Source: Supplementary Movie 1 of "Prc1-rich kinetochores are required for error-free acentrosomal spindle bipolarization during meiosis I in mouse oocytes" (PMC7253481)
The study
The authors ask whether kinetochores, the structures that link chromosomes to microtubules, play a part in building the spindle in mouse oocytes, which have no centrosomes. They deleted the gene for Ndc80, a kinetochore component that anchors microtubules, only in oocytes, and filmed living oocytes during meiotic maturation.

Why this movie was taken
It compares two genotypes side by side. Left, Ndc80f/f (control); right, Ndc80f/f Zp3-Cre (Ndc80-deleted). Green is EGFP-Map4, marking microtubules; magenta is H2B-mCherry, marking chromosomes. Frames are confocal z-projections; the methods give 11 sections 4 µm apart, every 5 or 6 min. The printed clock (h:min:s) runs from 00:00:00 to about 11:43:40 over 141 frames, about 5 min apart. The paper counts time from nuclear envelope breakdown; that the movie's zero is the same point is likely but not stated. No scale bar is shown. An asterisk in the left panel late in the movie is not explained in the available text.

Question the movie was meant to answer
How do the microtubules and chromosomes behave over time in oocytes with and without Ndc80, and do the two differ?

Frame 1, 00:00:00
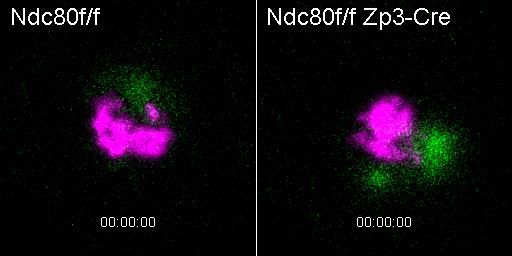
Both oocytes are at the very start of meiosis I, with condensed chromosomes but no spindle yet. A mouse oocyte has no centrosomes, so it must build a bipolar spindle from many acentriolar microtubule-organizing centres (MTOCs) and from microtubules nucleated around chromatin. In other work, these microtubules first form a ball around the chromosomes, which motors and crosslinkers then elongate as MTOCs sort to two poles. Kinetochores later use the Ndc80 complex to hold microtubule ends, allowing homologous pairs to align and separate. The experiment asks whether they also help shape the spindle itself, by removing Ndc80 only from the oocyte.

H2B-mCherry shows the chromosomes still crowded together, in a curved mass in the control and a lobed clump in the Ndc80-deleted oocyte, as expected around nuclear envelope breakdown, although the envelope is unlabelled. EGFP-Map4 shows microtubules gathered beside the chromosomes rather than among them: one faint, diffuse cloud in the control, and a brighter large focus plus a smaller one in the deleted oocyte. These are probably asters around MTOCs at the former nuclear surface. The difference in brightness could reflect reporter expression or slight timing differences, so a single pair of oocytes at this stage says nothing yet about Ndc80.

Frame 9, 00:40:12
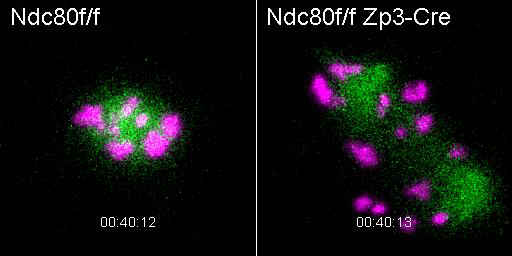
In both oocytes, microtubules have invaded the chromosome mass and are pulling or pushing it apart, but only the Ndc80-deleted oocyte lets the whole assembly stretch. In the control, EGFP-Map4 spreads from beside the chromosomes to among them, and the mass gradually splits into clusters around a compact microtubule ball, the expected early prometaphase arrangement.

In the deleted oocyte, the clump breaks open between about 5 and 15 min, and by 25 min many separate chromosome bodies are strung along an elongated array. The two initial microtubule foci come together at one end, then a second mass appears among the chromosomes at the opposite end by 35 to 40 min. Chromosomes are therefore being moved without Ndc80, probably by forces on their arms, such as chromokinesins, or by the expanding array carrying them. The early stretching may mean that Ndc80 normally restrains elongation, but the deleted oocyte's initially brighter, separate foci could also contribute. Whether the two masses are stable poles is not yet clear.

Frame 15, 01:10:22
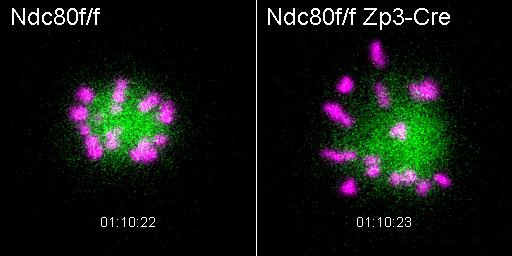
The Ndc80-deleted oocyte does not keep its stretched array: the two microtubule masses draw together from 45 min, touch by about 50 to 55 min and form one broad ball by about 60 to 65 min. They were therefore not stable poles, and my earlier reading of the stretch as early spindle elongation was premature. Minus-end motors such as dynein or HSET probably fuse the asters, although the array tilting in depth could exaggerate the shortening in projection.

The control's chromosome clusters resolve into smaller bodies spread around the surface of a compact microtubule ball, with some overlying it. This fits the individualization of paired homologues described in other mouse oocyte work (PMC3659288). They circle the ball rather than forming a band across it.

The deleted oocyte's chromosomes draw closer but remain loosely scattered, several beyond the dense microtubules. Some rod-like ones point toward the ball, suggesting that microtubules still engage them, perhaps through lateral kinetochore contacts or chromosome arms. Neither oocyte shows a clear bipolar spindle yet.

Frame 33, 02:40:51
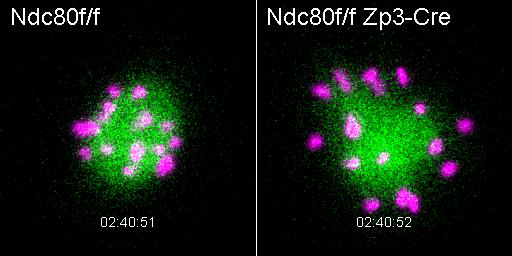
The control now starts to break the symmetry of its microtubule ball, while the Ndc80-deleted oocyte enlarges its ball without settling on an axis. Until about 1:55 the control's chromosomes separate into compact bodies over a round ball. From about 2:10 the ball grows and becomes oval, and by 2:40 EGFP-Map4 reaches past the chromosomes on two opposite sides. This is probably the onset of bipolarization, driven in other mouse oocyte work by kinesin-5 sliding antiparallel microtubules and by MTOC sorting, but distinct poles are not yet visible.

In the deleted oocyte, the dense microtubules, off-centre and briefly band-like at 1:40, become more central and rounded by 2:10, then irregular in outline. Most chromosomes ring this mass, several beyond its dense region, and they change neighbours without forming a compact belt. Outward forces on chromosome arms probably persist there without Ndc80-based attachments to hold chromosomes close. Many early rods also look shorter, consistent with continued condensation or reorientation in depth.

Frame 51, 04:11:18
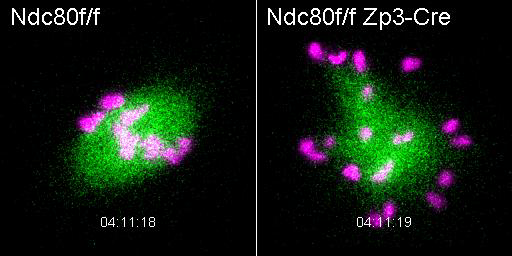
The control now builds a bipolar spindle, whereas the Ndc80-deleted oocyte deforms its microtubules without producing two opposed poles. Control chromosomes gather into a belt while the ball is still compact at 2:55 to 3:26, then EGFP-Map4 lengthens clearly across that belt from about 3:55, forming an oval array by 4:11. My earlier onset at 2:40 was therefore too early, or marked only a weak bias. Belt formation before elongation is consistent with kinetochores helping to organise antiparallel microtubules near the middle, perhaps by concentrating crosslinkers, while kinesin-5 slides them apart.

In the deleted oocyte, microtubules extend one tapering arm from a broad mass toward a chromosome group, giving a triangular outline. Chromosomes sit at and beyond its tip, while others stay scattered around or over the mass. The arm may be an incipient pole or a bundle pushing chromosomes outward. Microtubules can thus focus locally without Ndc80, but neither a common axis nor a chromosome belt follows here.

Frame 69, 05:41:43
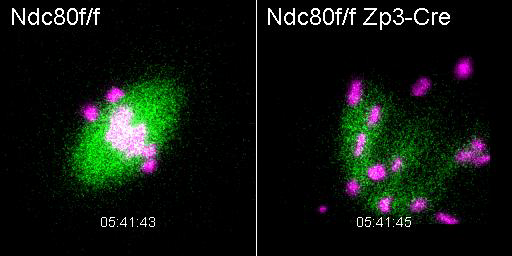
The control consolidates a bipolar spindle, while the Ndc80-deleted oocyte keeps remodelling its microtubules around arms that do not oppose each other. Control chromosomes close from a loose belt into a compact plate across the oval array between 4:11 and 4:41, and the array then holds its axis apart from a modest turn. This fits kinetochore attachments balancing pulls toward both ends, though two or three chromosomes remain at the plate's edges, so alignment is incomplete.

In the deleted oocyte, the tapering arm thins by about 5:00 as the mass becomes fan-shaped, but from 5:16 it thickens again toward the same chromosomes. By 5:26 to 5:31 two arms diverge from a bright corner, nearly at right angles. A three-dimensional reconstruction of what appears to be this moment, in another movie of the study, keeps that angle, so projection does not create it. The arm is thus a recurring bundle without an opposed partner. At 5:41 several rod-like chromosomes lie lengthwise along it, suggesting contact with microtubule sides, and a separate microtubule patch lies among chromosomes toward the other arm's end. Motors and crosslinkers can apparently still bundle microtubules, but without a lasting common midzone. EGFP-Map4 dims at 5:41 far more than H2B-mCherry, so drift out of the imaged depth is unlikely to be the whole cause.

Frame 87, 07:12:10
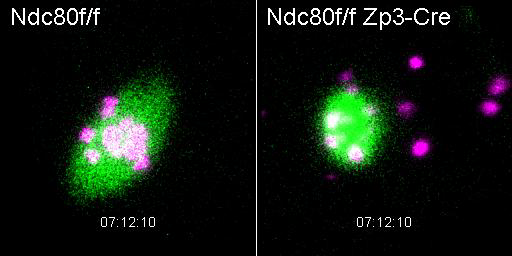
The Ndc80-deleted oocyte's sprawling array thins, draws out one strand and collapses inward, while the control holds its bipolar spindle. In the deleted oocyte, chromosomes along the band gather into an arc by 5:57 to 6:12 and crowd into a U-shaped clump by 6:27. From about 6:07 a curved microtubule strand runs from this mass to the distant chromosomes; it thins by 6:22 and is broken by 6:27, leaving a small microtubule patch with the stranded ones. EGFP-Map4 then condenses into a dense, brighter ball by 6:42, with some chromosomes in or around it.

Two readings compete. Minus-end motors may simply win where no stable antiparallel midzone resists them. Alternatively, the oocyte may leave meiosis I early: total EGFP-Map4 falls by about two thirds from 5:16 to 6:07 and then recovers, while H2B-mCherry falls only about a fifth, so drift alone does not explain it. Loss of Spc24, another Ndc80-complex subunit, weakens the spindle checkpoint and hastens meiosis I exit in mouse oocytes (PMC5342138). Against this, chromosomes split only into a large clump and a few strays, not two even groups.

The control's axis barely changes. Its plate tightens around 6:27, yet two or three chromosomes sit off one edge again by 6:57, suggesting that their attachments are still being adjusted.

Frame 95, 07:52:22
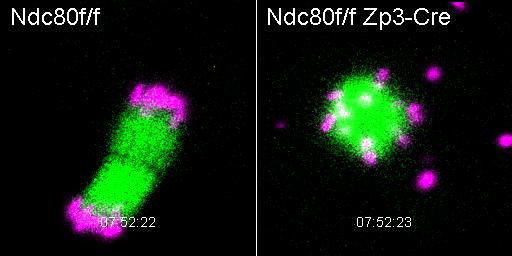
The control enters anaphase I, whereas the Ndc80-deleted oocyte rebuilds a compact array without a lasting axis. The control's plate is intact at 7:37, with two or three chromosomes still at one edge. At 7:42 it opens into a broad, uneven ring of thinner bodies in a spindle projecting about a tenth shorter than at 7:12, so homologues may be starting to part, or the spindle may be tipping in depth. By 7:47 two opposed groups of smaller bodies are apart, presumably separated homologues after APC/C-activated separase cut arm cohesin. By 7:52 they cap both ends of a narrower, longer array. Kinetochore attachments probably drew them poleward while antiparallel sliding lengthened the spindle. EGFP-Map4 brightens between the groups, suggesting bundling or stronger Map4 binding as Cdk1 activity falls. The thin dark line across the middle probably marks the antiparallel overlap, where dense crosslinkers can exclude other proteins.

The deleted oocyte's compact ball loosens from 7:17, turns oval by 7:27 to 7:37, then rounds up again, so its collapse was partly reversible and the new axis did not last. Chromosomes spread to its rim while others remain far outside, two of them near a separate wisp of microtubules until about 7:22. No two-way segregation is seen here, but the earlier loss and recovery of EGFP-Map4 keeps an early exit from meiosis I possible.

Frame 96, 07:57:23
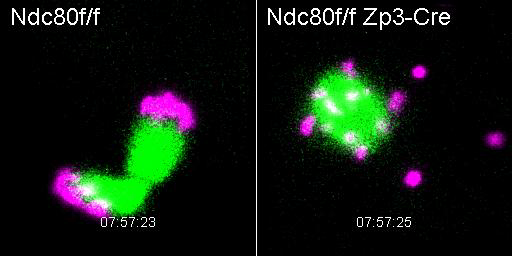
The control probably begins cytokinesis: within five minutes its straight anaphase spindle folds sharply at the middle, and the two halves, each still capped by chromosomes, meet at a narrow waist. The bend falls about where the dark line lay, which supports reading that line as the midzone. A contractile ring closing around the midzone during polar body extrusion could pinch and kink it, though the cortex is unlabelled. Continued sliding could also buckle the spindle against the cortex, but the path along the bent array is hardly longer than before. EGFP-Map4 brightens in both halves, most clearly the previously dimmer one, consistent with tighter bundling or stronger Map4 binding as Cdk1 activity falls, although tilt into the imaged depth could contribute.

The Ndc80-deleted oocyte keeps its compact microtubule ball, with chromosomes over it, at its rim and stranded outside. It shows neither a lasting axis nor segregation while the control divides, and whether it is still in meiosis I or has already left it cannot be read from these signals.

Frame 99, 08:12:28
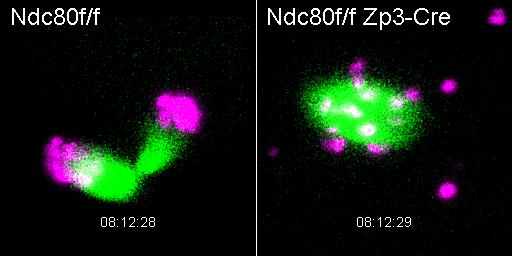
The control is progressing through late anaphase or telophase: its two spindle halves, still broadly joined at 7:57, meet only at a fine neck by 8:12. This continued narrowing, with the bend held, favours a closing contractile ring over simple buckling, although the cortex is unlabelled. In the half with the more compact chromosomes, EGFP-Map4 thins beside them but stays dense toward the neck. Microtubules there probably depolymerize at the pole side while the bundled midzone is squeezed toward a midbody. The other half stays broader, its chromosomes in a looser cup, perhaps seen obliquely, so which half enters the polar body is undecided.

The Ndc80-deleted oocyte stretches its ball again, reaching an oval by 8:02 that persists to 8:12. Sliding forces evidently still act without Ndc80, but chromosomes lie over and around the oval without forming a belt. Several remain far away, some entering or leaving the imaged field. Because the earlier oval rounded up, this is not yet a stable bipolar spindle.

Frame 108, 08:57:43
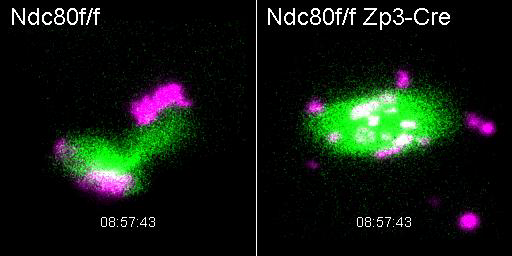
The control finishes squeezing its anaphase spindle and begins to dismantle it, while the Ndc80-deleted oocyte sustains an elongated array for the first time since its early stretch. The control's neck thins to a thread by 8:27 to 8:32, as expected when a midzone is compacted into a midbody. EGFP-Map4 then dims in both halves, probably as spindle microtubules depolymerize. One chromosome group flattens into a dense, curved bar. The other leaves its pole end by 8:42 and gathers beside the neck, leaving one body behind, so the groups lie about 30 percent closer by 8:47 than at 8:27; its half may be rotating or reorganising, perhaps toward meiosis II. The neck looks broader by 8:52, possibly from overlap in projection; furrow regression cannot be excluded without a cortical marker.

The deleted oocyte's oval lengthens through the whole interval, by about a fifth, at nearly constant width, with modest tilting. Unlike the earlier reversible oval, this suggests that sliding and crosslinking can elongate an array without Ndc80. Another movie of the study reconstructs what appears to be this oocyte near 8:37 and labels it MII. This favours a meiosis II spindle, built after an early exit from meiosis I, over a very late meiosis I spindle. Its ends remain broad, chromosomes form no plate, and several stay stranded outside.

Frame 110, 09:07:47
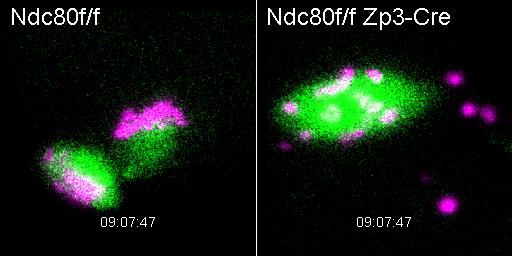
The control completes the separation of its two anaphase microtubule masses. The neck thins to a point of near contact by 9:02, and a gap opens by 9:07, which makes the furrow regression I left open unlikely: the wider neck at 8:52 was probably overlap in projection. The bridge may have been cut or merely thinned below detection, so abscission is not proven. One half, behind its flat chromosome bar, keeps a faint microtubule cone tapering toward the former neck. The other compacts into a brighter oval with chromosomes along one flank, perhaps reorganising for meiosis II, although which half is the polar body remains uncertain.

The Ndc80-deleted oocyte keeps its elongated array as the whole assembly drifts. Two chromosomes at its margins, one previously clear of it, move onto its edge, probably through motor-driven contacts with microtubule sides. The others shuffle without forming a plate, and several remain stranded, so a sustained axis alone has not organised chromosome alignment.

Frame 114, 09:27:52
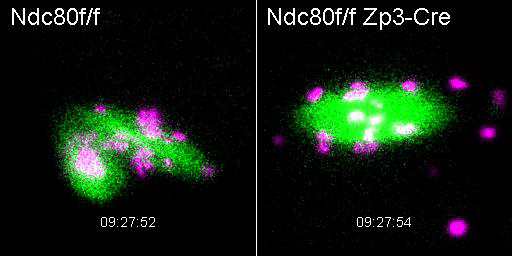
The control now begins building what is probably its meiosis II spindle, from the half with the flat chromosome bar. The old microtubule cone fades by 9:12. At 9:17 EGFP-Map4 spreads into the bar, which loosens into separate bodies, and by 9:22 to 9:27 an elongated array runs between chromosomes on both flanks, one of them near its far tip. This half is therefore probably the oocyte, reassembling microtubules around chromatin as Cdk1 activity rises again; no second round ball is evident. The other half rounds up around a chromosome clump and is more likely the polar body, which weakens my suggestion that it was reorganising for meiosis II. Their renewed contact may be overlap in projection.

The Ndc80-deleted oocyte holds its elongated axis, with ends now somewhat more tapered, so motors and crosslinkers can probably focus poles slowly without Ndc80. Chromosomes still shift individually: one near the old end now lies on the flank, while another moves outward to the margin by 9:27. No plate forms, and several remain stranded.

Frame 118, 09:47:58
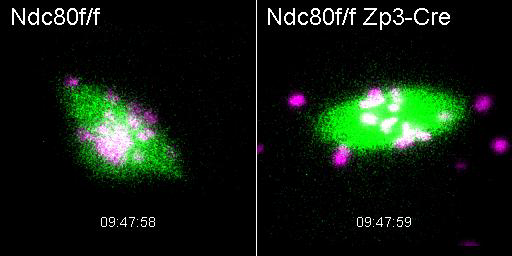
The control oocyte extends its probable meiosis II array into a spindle-like shape before aligning its chromosomes. The formerly bent array straightens and turns by 9:47, with EGFP-Map4 tapering toward both ends. Chromosomes resolve into separate bodies along it, one at one tip and a fainter one near the other, so the ends taper before chromosomes align. The round half's dense chromosome clump moves over the array's middle. This is probably the polar body overlapping in projection, although the two microtubule masses rejoining cannot be excluded, and the overlap may exaggerate how central the chromosomes look.

The Ndc80-deleted oocyte sustains its elongated axis and now gathers some chromosomes into a loose band across the middle. One moves from the margin to join this band by 9:37 to 9:42, probably through chromokinesins or lateral contacts acting without Ndc80. Others move oppositely: one leaves the edge to beyond one end, and another shifts toward the other end. Partial congression is therefore possible, but it is not shared by all chromosomes.

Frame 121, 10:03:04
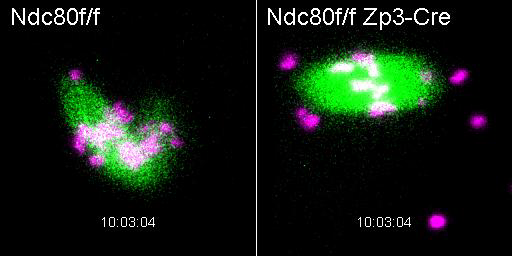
The Ndc80-deleted oocyte draws more chromosomes toward the middle of its spindle, while the control's probable polar body slides off the oocyte's array. In the deleted oocyte, the loose band tightens by 9:58 into a narrower column across the spindle, and a chromosome lying to one side joins it by 10:03. This suggests that chromokinesins or lateral contacts can bring chromosomes to a shared midzone once the axis is stable. A faint chromosome outside probably also reaches the edge. Yet one flank chromosome and one near an end stay off the column, and others remain stranded as the whole assembly drifts, so congression is still incomplete.

The control's combined outline holds its shape until about 9:53, then opens into a V by 10:03, with chromosomes in two loose groups and one still at a tip. The dense clump, which moved over the array from one side, now emerges on the other. The V is therefore probably two bodies separating in projection rather than one buckling spindle, although crossing chromosomes cannot each be followed. The oocyte's own chromosomes lie in one arm, not yet aligned.

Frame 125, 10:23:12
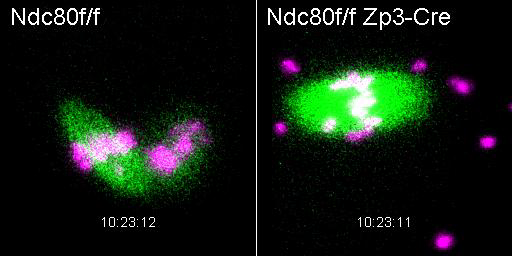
The control now forms what is probably a meiosis II plate, and the V-shaped outline resolves into two assemblies. The chromosome at the tip moves inward by about 10:08 and joins its group. That group then tightens into a band across a straight EGFP-Map4 array, with one faint body still off it. The other group, a dense clump with smaller bodies in sparser microtubules, draws apart and is probably the polar body, which supports the overlap explanation. Re-established kinetochore attachments could drive the alignment.

The Ndc80-deleted oocyte keeps its elongated spindle and recruits more chromosomes toward the middle. The flank chromosome first strays toward one end, then returns to join the column by 10:23, and a stranded one moves onto the spindle from outside. Another, however, leaves the far end and lies clear of the microtubules. Without Ndc80, chromosomes can probably move by chromokinesins or lateral contacts, but they are not held reliably. Alignment remains partial, with no segregation.

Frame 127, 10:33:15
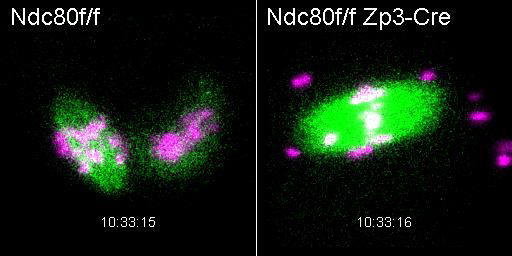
The control has not yet held a settled meiosis II plate. The band across its array loosens by 10:28, and by 10:33 H2B-mCherry shows separate bodies spread along much of the EGFP-Map4 array, some along one flank. My plate reading at 10:23 was therefore premature, or caught only a transient alignment. Kinetochore attachments are probably still being made and corrected, although a turn in depth could make a plate look dispersed. The gap to the other assembly widens while that one keeps its dense clump and sparse microtubules, which supports two separate bodies, with the probable polar body no longer overlapping.

The Ndc80-deleted oocyte tilts its spindle, and its chromosome column stays near the middle, so centring is maintained as the axis turns. Yet the column thins into separate groups by 10:33, two bodies at its edge shift back and forth along the axis, and one near an end does not join. Stranded chromosomes remain outside. This fits chromokinesin or lateral-contact forces that centre chromosomes without firmly anchoring them.

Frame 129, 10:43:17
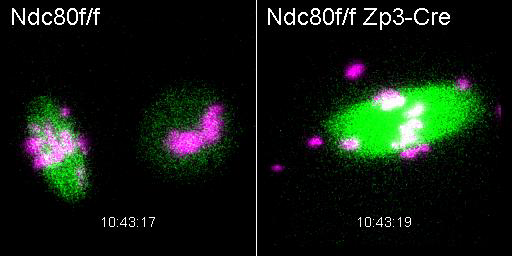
The control now separates the fates of its two meiotic products. In the probable polar body, EGFP-Map4 loses its elongated form and by 10:43 fills a faint, even disc around the chromosomes, which fuse into one smooth, bent clump. Its spindle microtubules have probably depolymerized, releasing Map4 to spread through a small round cell, which strengthens the polar body identification. The oocyte keeps a dense microtubule array and regathers most chromosomes into a broad band across it, sharply bounded toward one pole. One body remains on the flank toward that pole and another near the opposite end, so kinetochore attachments are probably still being corrected.

The Ndc80-deleted oocyte holds its bipolar axis. Its chromosome column closes up at 10:38, then splits again by 10:43 while staying near the middle, so centring forces persist without locking the chromosomes into a plate. The chromosome near one end does not congress, one just beyond that end moves slightly clear of the microtubules, and others stay stranded.

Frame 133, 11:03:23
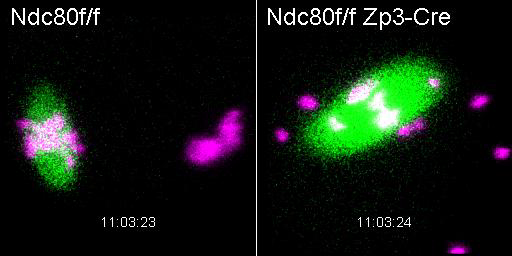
The control's probable polar body has probably lysed, while its oocyte tightens a meiosis II plate. The faint EGFP-Map4 disc vanishes within five minutes, by 10:48, yet the bent chromosome clump persists almost unchanged. Soluble Map4 escaping through a ruptured membrane fits this better than gradual degradation, and drift out of focus is unlikely with the chromatin still visible. In the oocyte, the off-band bodies move inward by about 10:48 to 10:53, and by 11:03 a band crosses the array with chromosome-free microtubules toward both poles. One flank body still trails, so kinetochore attachments are probably nearly, but not fully, settled.

The Ndc80-deleted oocyte keeps its bipolar spindle as it tilts. Its midzone chromosomes bunch into two touching groups, while a neighbouring edge group separates along the axis at 10:58 and regathers by 11:03. The chromosome at the far end now overlies microtubules but does not congress, and one stays near the other end. At least five remain stranded, without segregation: microtubule contact alone does not ensure alignment.

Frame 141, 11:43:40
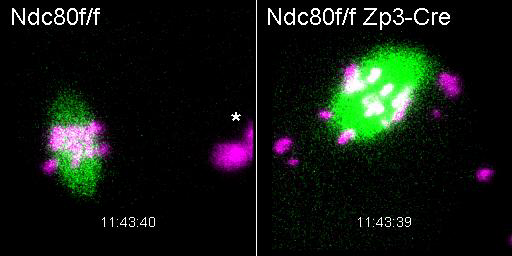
The Ndc80-deleted oocyte ends with a shortened spindle and no settled plate, whereas the control holds a near-complete meiosis II alignment. The deleted spindle shrinks slightly from about 11:18, holds until 11:33, then shortens by roughly 15 percent and broadens a little by 11:43. Inward motor forces may again outweigh sliding, as in the earlier collapse, though tilting in depth could contribute. Its midzone column breaks into separate bodies, some rod-like and lying along the axis. The chromosomes near the two ends move outward past the microtubules by 11:23 to 11:28; one later touches the edge again. Without Ndc80, probable arm-based or lateral forces move chromosomes but do not anchor them, and no segregation has occurred on this spindle.

The control's band loosens around 11:18, then sharpens by 11:43 with one body still on the flank, suggesting continued attachment correction while awaiting fertilisation. The asterisk follows the microtubule-free chromatin clump, so it probably marks the polar body.

In this pair, the Ndc80-deleted oocyte built no bipolar spindle while the control was in metaphase I. The one it built later, probably in meiosis II, held an axis for hours but never a stable plate.

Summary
Mouse oocytes lack centrosomes, so motors and crosslinkers must sort microtubules from many organising centres into two poles. Kinetochores bind microtubule ends through Ndc80.

The control spread its chromosomes over a compact microtubule ball by about 1:10, formed a chromosome belt around 3:00 to 3:30, and elongated the ball into a bipolar spindle from about 3:55. Its chromosomes were mostly in a plate by 4:41, anaphase I came at 7:47 to 7:52, and the two halves pulled apart by 9:07. The oocyte then assembled a probable meiosis II spindle and held a near-complete plate at 11:43.

The Ndc80-deleted oocyte stretched its array early, fused it into a ball by 1:05, then extended unopposed arms between about 3:00 and 5:40. The array thinned, drew out a strand toward distant chromosomes that broke by 6:27, and collapsed into a ball by 6:42. An elongated axis lasted only from about 8:02. Chromosomes partly gathered at midzone from 9:37, but several stayed stranded. No even segregation was seen, and the spindle shortened mainly after 11:33.

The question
The two oocytes clearly differ. With Ndc80, chromosomes gathered into a belt before the spindle elongated, the axis then held, and chromosomes aligned and segregated (3:55 to 7:52). Without it, microtubules still assembled and bundled, but formed no bipolar spindle in the hours when the control had one (compare 5:41), and chromosomes never formed a settled plate (8:57, 10:03, 11:43). The late elongated array is probably not delayed meiosis I bipolarity: another movie of the study labels what appears to be the same array MII. Ndc80 therefore seems to matter most for shaping the first spindle.

The movie answers the descriptive question clearly for this pair, but the mechanism only partly. It shows one oocyte per genotype, without pole or kinetochore markers. Other mouse oocyte work links NDC80-NUF2 to bipolarization through the crosslinker PRC1, and finds that it can occur without stable kinetochore attachment (PMC12214816). Reduced Cdk1 support is another possible contributor, since Hec1 (Ndc80) depletion destabilises cyclin B2 (PMC3659288).

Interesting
The deleted oocyte may have left meiosis I early. Between 5:16 and 6:07 its EGFP-Map4 fell by about two thirds while H2B-mCherry fell about a fifth, before a bright array re-formed (6:42). Loss of Spc24, another Ndc80-complex subunit, weakens the checkpoint and hastens meiosis I exit (PMC5342138). Motor-driven collapse within meiosis I is the alternative. Confidence is moderate. A Cdk1 or cyclin B1 reporter with a membrane marker, plus an APC/C inhibitor, would test it.

Lasting bipolarity came without Ndc80. The oval of 7:27 rounded up, whereas that of 8:02 lasted. Meiosis II may need Ndc80 less, or more time or residual protein may suffice. Holding deleted oocytes in meiosis I and staining for Ndc80 and PRC1 would separate these.

Chromosomes without Ndc80 moved both ways: some joined the midzone (9:37 to 10:23), while others left the spindle (10:23, 11:23). Chromokinesins or lateral contacts could cause both. The movements are fairly certain, their cause is not. Depleting the chromokinesin Kid in deleted oocytes, with kinetochores labelled, would separate these forces.

The control's probable polar body lost its Map4 signal within five minutes (10:43 to 10:48), while its chromatin persisted. Membrane rupture is my favoured reading, and imaging stress could contribute. Confidence is moderate. A membrane marker with a soluble dye, and unilluminated controls, would test it.

